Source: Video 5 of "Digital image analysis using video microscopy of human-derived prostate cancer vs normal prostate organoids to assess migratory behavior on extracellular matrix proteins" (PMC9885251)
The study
The authors place organoids from human prostate tumour or matched normal tissue, and spheroids of a prostate cell line, on glass-bottom dishes coated with one of two matrix proteins, Laminin-332 or Laminin-511, and record their shape over time.

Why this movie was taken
It is the representative example of an RWPE-1 spheroid on Laminin-332. RWPE-1 is a nontumorigenic, immortalized epithelial line from histologically normal adult human prostate, grown here in 3D, then plated on the coated dish. Single panel, greyscale, apparently transmitted light; no fluorescent marker is described. Images were taken every hour at 37°C; the printed clock runs from 0 to 23 hr over 24 frames. Scale bar 100 µm.

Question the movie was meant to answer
What, if anything, happens to the shape and outline of the spheroid and its cells on this substrate over time?

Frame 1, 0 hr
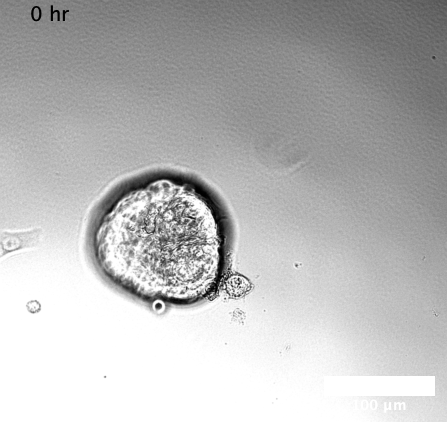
RWPE-1 cells are immortalized but nontumorigenic prostate epithelial cells, and in 3D they hold together as a spheroid through cadherin junctions and cortical actomyosin tension, which keep the surface small and round. Laminin-332 is a basement-membrane protein that, in other epithelia, is bound by integrins α6β4 and α3β1; α6β4 can anchor cells through hemidesmosome-like contacts, while α3β1 supports spreading and migration. The coated dish therefore sets up a contest between cohesion within the spheroid and adhesion to the substrate, and the movie asks which one prevails and whether cells leave singly or as a connected sheet.

At 0 hr cohesion dominates. The spheroid is a compact, multilayered mass about 110 µm across, its surface scalloped by rounded outer cells, and the broad dark rim, an optical effect of its steep sides, fits a body still standing tall on the dish. No lamellipodia or flat cells extend from its base, although thin contacts underneath would be hidden. A small rounded cell or cluster with granular material sits at one edge, possibly shed or dying. A separate, flattened cell with a visible nucleus lies some distance away; if it is RWPE-1, it suggests the surface already permits spreading.

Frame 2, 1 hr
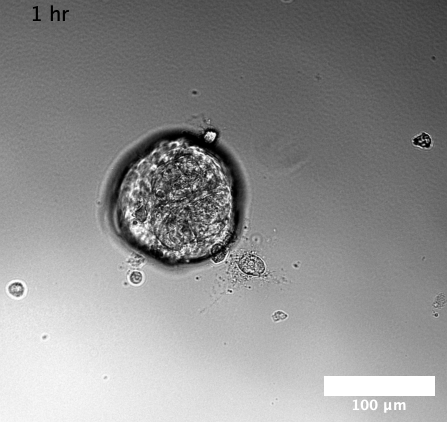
The spheroid still behaves as one cohesive body and is not yet firmly anchored. It has shifted about 40 µm within the hour while staying close to 110 µm across. No lamellipodia or flat cells lead the way, so passive drift or rolling is more likely than collective crawling; a stage shift may contribute, but the neighbouring cells moved by different amounts. Its outline is somewhat smoother and a crease crosses the interior, which could reflect junctional and actomyosin compaction, though rotation or a focus change would look similar.

The rounded cell beside it now sits apart from the spheroid, as an oval body within a broad, granular skirt with a fine strand. This may be early spreading onto the laminin, with the nucleus showing through thin cytoplasm, or a dying cell leaking its contents. The distant flattened cell, which lay at the very edge of the field, is out of view. It may simply have crawled off or been shifted out, so its loss says nothing either way about whether the surface supports spreading.

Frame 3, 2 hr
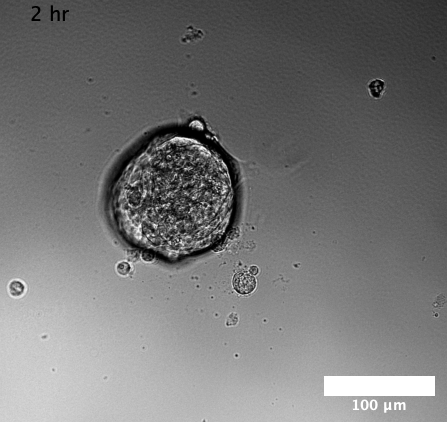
The spheroid has probably begun to grip the laminin. It held its position this hour after the earlier shift, and its margin now draws out into a small peak with a fine strand on the side away from the loose cells, while the opposite base keeps a blunt corner. A free body under cortical tension would tend to round up, so these points suggest local attachments resisting that tension, probably through integrins such as α3β1. Attached debris could also distort the edge, and no clear lamellipodium or outgrowing sheet is visible. The body remains about 110 µm across, so cohesion still dominates. The crease across its interior is gone, leaving a more even texture; cell rearrangement or a different focal plane could explain this.

The neighbouring oval cell is now round, with a small sphere beside it and most of its granular skirt lost. This weakens my early-spreading reading and favours a poorly attached, possibly dying cell amid shed debris.

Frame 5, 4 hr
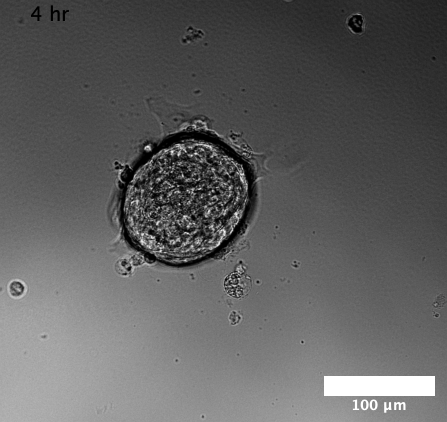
The spheroid's basal cells have begun to spread on the laminin, sending out thin lamellae while their neighbours hold the mass together. A small veil and a triangular extension at 3 hr become, by 4 hr, a broad sheet reaching roughly 30 µm from one side and a forked extension where the first strand appeared. A fainter veil borders the opposite flank. This supports the strand as early adhesion rather than debris, whereas the blunt basal corner has smoothed away and was probably not a lasting anchor.

Concave edges between pointed tips suggest actomyosin tension pulling between integrin attachment sites, with Rac-driven actin assembly probably advancing the membrane. The body moved about 10 µm toward the forked extension while distant debris stayed put, so uneven traction is plausible. It remains about 110–120 µm across, and no cell has clearly left.

The loose neighbour is now coarsely granular with a clear blister, further favouring cell death.

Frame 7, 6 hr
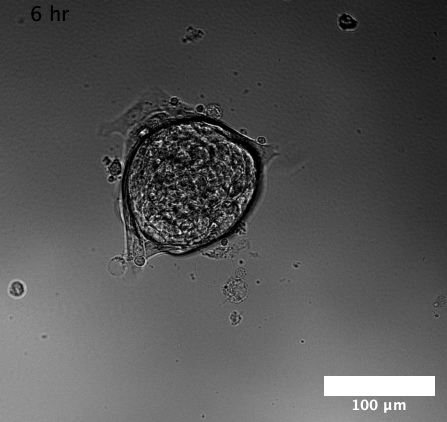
Basal cells are now flattening onto the laminin as a connected apron, and the spheroid is being pulled from a ball into a rounded triangle. At the leading flank, the thin sheet showed a nucleus-like disc at 5 hr. By 6 hr it is broader and has grown a sideways lobe, so at least one cell body has probably followed its lamella out.

On the lower flank, a sideways strand seen at 5 hr is gone by 6 hr, replaced by a fibrous extension pointing downward: protrusions probe, and only some stabilize. The forked extension persists. Straight or concave edges running between these corners suggest contractile actin bundles under tension between adhesions. The body has moved roughly 15 µm since 4 hr toward the side bearing the leading sheet and is only slightly wider, about 125 µm at its widest, consistent with net traction and early flattening. Cohesion still holds; no spreading cell has separated.

The granular neighbour and a round body near the lower extension have become paler, and a large, clear blister swells beside basal debris, probably membrane ballooning from a dying cell.

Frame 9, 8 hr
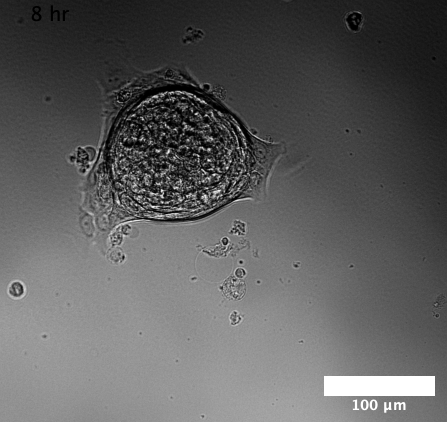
Basal cells are now moving out onto the laminin, not just extending membrane, and the spheroid travels with them. Oval, nucleus-like outlines, some with nucleolus-like spots, now lie in the sheets on three flanks, strengthening the earlier idea that cell bodies follow their lamellae. The forked extension has filled in as a continuous sheet with at least two such outlines, and the downward protrusion has become a lobe of several flattened cells.

The main mass moved about 15 µm in each of the two hours toward the leading sheet, leaving the basal debris and blister behind. Because that debris stayed put, traction from the cell sheets probably exceeds adhesion at the rear. The smooth, sheet-free rear edge curves tautly between two anchored corners, as expected if actomyosin tension is transmitted across cell junctions. The body is now roughly 130 µm wide, and its thinner dark rim suggests sloping, flattening sides. No spreading cell has clearly detached, so this remains collective movement.

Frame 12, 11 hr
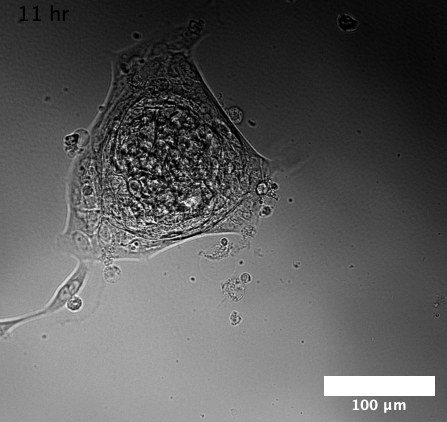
Cells are now feeding from the spheroid into a broad multicellular apron, so cohesion is giving way to collective spreading on laminin, and at least one cell divides during the move. The whole structure has lengthened from about 170 to 210 µm, and the core's dark rim has largely disappeared, suggesting that its steep sides are flattening. The formerly sheet-free rear edge now carries lamella, and the main mass has moved roughly 15 µm back toward the fixed debris. Traction is therefore probably balanced among several fronts, with no single leading sheet in lasting control.

At the apex, a flat cell with a nucleus at 9 hr gives way to a rounded, waisted cell at 10 hr. Inside it two parallel dark plates lie about 11 µm apart on either side of the waist, as separated chromosome sets flank a cleavage furrow in late anaphase or telophase. By 11 hr that site is broad sheet again, so the daughters have probably re-spread within the hour, although neither can be identified.

A spindle-shaped cell appears beside the lower corner only at 11 hr, its tail reaching the field edge. A loose round body has apparently been carried with it toward the spheroid, so it probably migrated in; escape from the apron remains possible.

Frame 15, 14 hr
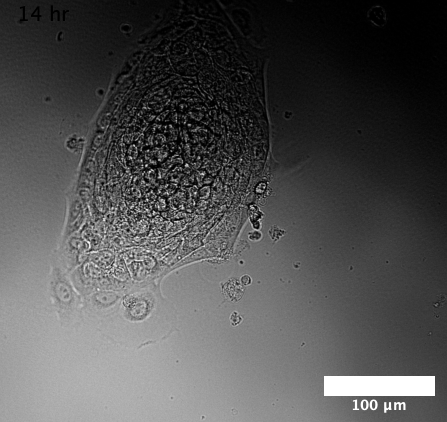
The spheroid is giving up most of its height to a spreading sheet. At 11 hr the core was still a dense mound ringed by curved cells. By 14 hr that boundary has dissolved into separate cell outlines, suggesting that cells have moved down and outward onto the laminin. The structure now spans at least 260 µm and runs out of the field at its apex, while its width stays near 185 µm. The taut, concave flank beside the apex has filled outward, so advancing cells have probably overcome its edge tension.

The spindle's tail at 11 hr probably linked it to a second cell. By 12 hr two separate cells are crawling freely, the nearer one apparently binucleate, with a broad fan-shaped lamella. It swings back to touch the apron at 13 hr, and both lie against it by 14 hr. This favours recruitment over lasting escape, probably through new cadherin contacts. The round body it carried is now a granular patch beside a nucleus; engulfment is possible but unproven.

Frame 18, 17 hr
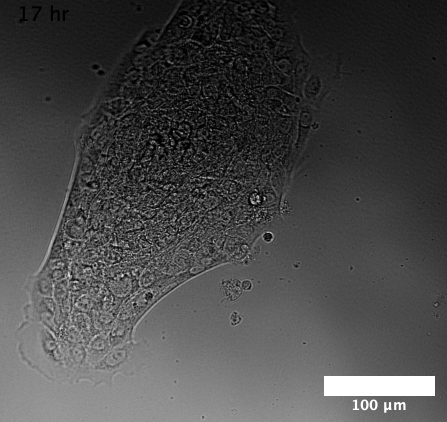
The spheroid is becoming a thick, flattened epithelial sheet. By 17 hr only a small dark patch remains of the 14 hr mound, while the visible mass has lengthened to about 370 µm, cut off at its apex by the field, and widened to roughly 200 µm. Overlapping outlines suggest it is still multilayered.

Its lower front advanced about 35 µm. The recruited binucleate cell, its two nuclei distinct at 15 hr, has apparently merged into this front with its granular cargo, strengthening the recruitment reading. Broad, scalloped lamellae now lead there, probably driven by branched actin assembly. Behind them, the concave edge has lengthened from about 75 to 120 µm between its ends and stays smooth and taut, consistent with a shared actomyosin cable.

Farther up this same flank, a flat cell from near the apex crawls along the margin. By 16 hr two nucleated cells lie outside the taut edge, and by 17 hr lamella spreads around both, so that edge too is being overrun by crawling cells. The sheet has also engulfed or spread beneath adjacent debris. A cell glimpsed at the field edge beyond the other margin at 16 hr is gone by 17 hr; it may have left, or joined the margin, which had already extended a lamella toward it.

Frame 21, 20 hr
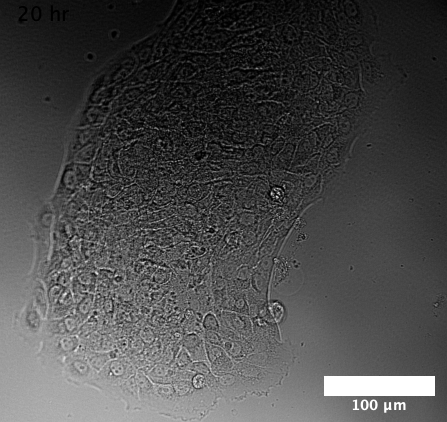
The spheroid is finishing its change into a broad cell sheet, with cells at the lower front now streaming sideways as well as outward. That front advanced about 30 µm downward, while its side margin swung roughly 130 µm beneath the former concave edge. A granular inclusion, probably the recruited cell's cargo, travelled sideways about 40 µm per hour, so cell bodies are moving too. Wide ruffled lamellae suggest Rac-driven actin assembly, with junctions keeping neighbours together.

The old concave bay filled in, and a new taut arc formed farther out. The edge under tension is therefore rebuilt as cells advance, rather than acting as a permanent barrier. Debris in the bay was covered or swept along.

The dark central patch has nearly vanished, and polygonal outlines with nuclei are clearer, fitting continued thinning; overlaps suggest several layers remain. On the opposite margin, a cell rounded up at 19 hr; by 20 hr two flatter profiles lie nearby. Division is possible, but rounding and re-spreading could explain this.

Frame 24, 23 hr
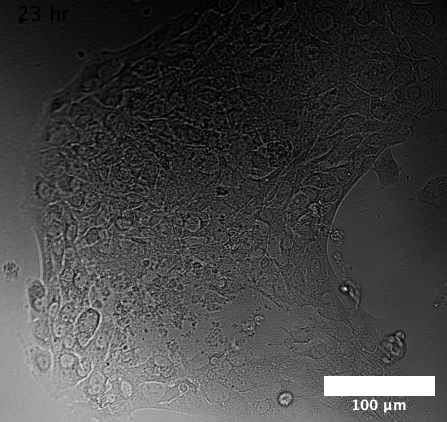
The former spheroid is now a sheet larger than the field, still moving mainly as a connected group. Its lower region outruns its interior: a round inclusion near the front travelled about 80 µm, almost all sideways, while a dark one deeper in moved about 35 µm, mostly downward. That difference should shear and stretch the tissue, probably explaining the smooth patch that opened between them from 21 hr. The patch could be a very thin cell layer exposed as overlying cells parted, or a true gap; its ragged border and scattered granules fit either.

The bay's margin advanced roughly 50 µm, pushing or carrying debris, yet stayed a smooth arc, consistent with contractile tension being rebuilt as cells advance. Above the bay, the upper flank advanced at least 45 µm and ran off the field behind broad lamellae, so the bay is now flanked by two spreading lobes. The opposite upper flank moved out about 30 µm.

A granular cell lay against the tip of the upper lobe at 22 hr; at 23 hr one angular, granular cell clings to the bay's rim and another lies separate beyond it. This makes detachment from the lobe plausible, but arrival from outside is not excluded. A swollen oval cell near the opposite margin could be entering division or dying; no daughters are visible.

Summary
RWPE-1 spheroids balance cohesion between cells (cadherin junctions, actomyosin tension) against integrin grip on laminin; these molecules are inferred from other work. From 0 to 2 hr cohesion prevailed: the spheroid stayed about 110 µm across, drifted, then held position with small drawn-out points. By 4 hr basal cells extended thin lamellae. By 8 hr nuclei lay within sheets on three flanks, and the mass had travelled past fixed debris, so the cells were exerting traction. From 11 hr the mound sank as cells fed outward. By 17 hr it was a thick sheet at least 370 by 200 µm, with broad lamellae at its lower front. Cells then streamed sideways, and by 23 hr the sheet exceeded the field.

A solid 110 µm sphere spread over the roughly 0.11 mm² visible at 23 hr would average about 6–7 µm thick, so redistribution could explain most of the expansion. Proliferation contributes something: one apical cell was caught in late mitosis at 10 hr, but the division rate cannot be counted. Movement stayed mainly collective.

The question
For this spheroid the movie answers clearly: it loses its round outline, becomes angular, then flattens into a wide, mostly connected sheet. Compare 0 hr (compact ball), 4 hr (first broad lamella), 8 hr (cornered outline with nucleated sheets), 17 hr (elongated sheet) and 23 hr (sheet beyond the field). Its cells change from crowded, rounded profiles to flat, nucleated, often polygonal ones, with broad lamellae at the front.

The answer is partial in three respects. Final size and outline are cut off by the field. Individual cell escape is unresolved, including the two granular cells at 23 hr. And the behaviour is not shown to be specific to Laminin-332: in the companion Laminin-511 movie a smaller RWPE-1 spheroid, about 60 µm across, also flattens into a sheet, still mounded at 20 hr and largely flat by about 26 hr, and there one cell visibly separates at 19 hr. With one spheroid of different size on each protein, the difference in pace cannot be assigned to the laminin.

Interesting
1. Smooth concave edges form between anchored corners (8 and 17 hr) and reappear farther out as cells advance (23 hr), while lamellae lead at convex fronts. In kidney epithelial sheets, concave edges favour purse-string contraction and convex edges favour lamellipodial crawling [PMC12527913]. This could mean that a multicellular actomyosin cable is continually rebuilt here. The arcs are clear; the cable is moderately likely. Live F-actin and myosin imaging, laser cutting of the edge and myosin inhibition would test it.

2. Two free cells crawled nearby at 12 hr and lay against the apron by 14 hr; one, apparently binucleate, seemed to join the front by 17 hr. Sheets may capture stray cells through new cadherin contacts. Contact is likely, true incorporation less certain. Mixing differently labelled cells, with and without E-cadherin blocking, would show it.

3. A smooth patch strewn with granules opened inside the sheet from 21 hr. It may be a stretched thin layer, a tear, or a site where debris from dead core cells is exposed. Confidence is low. Confocal membrane imaging with a death dye would separate these, and traction mapping would show whether faster frontal movement stretches the tissue there.

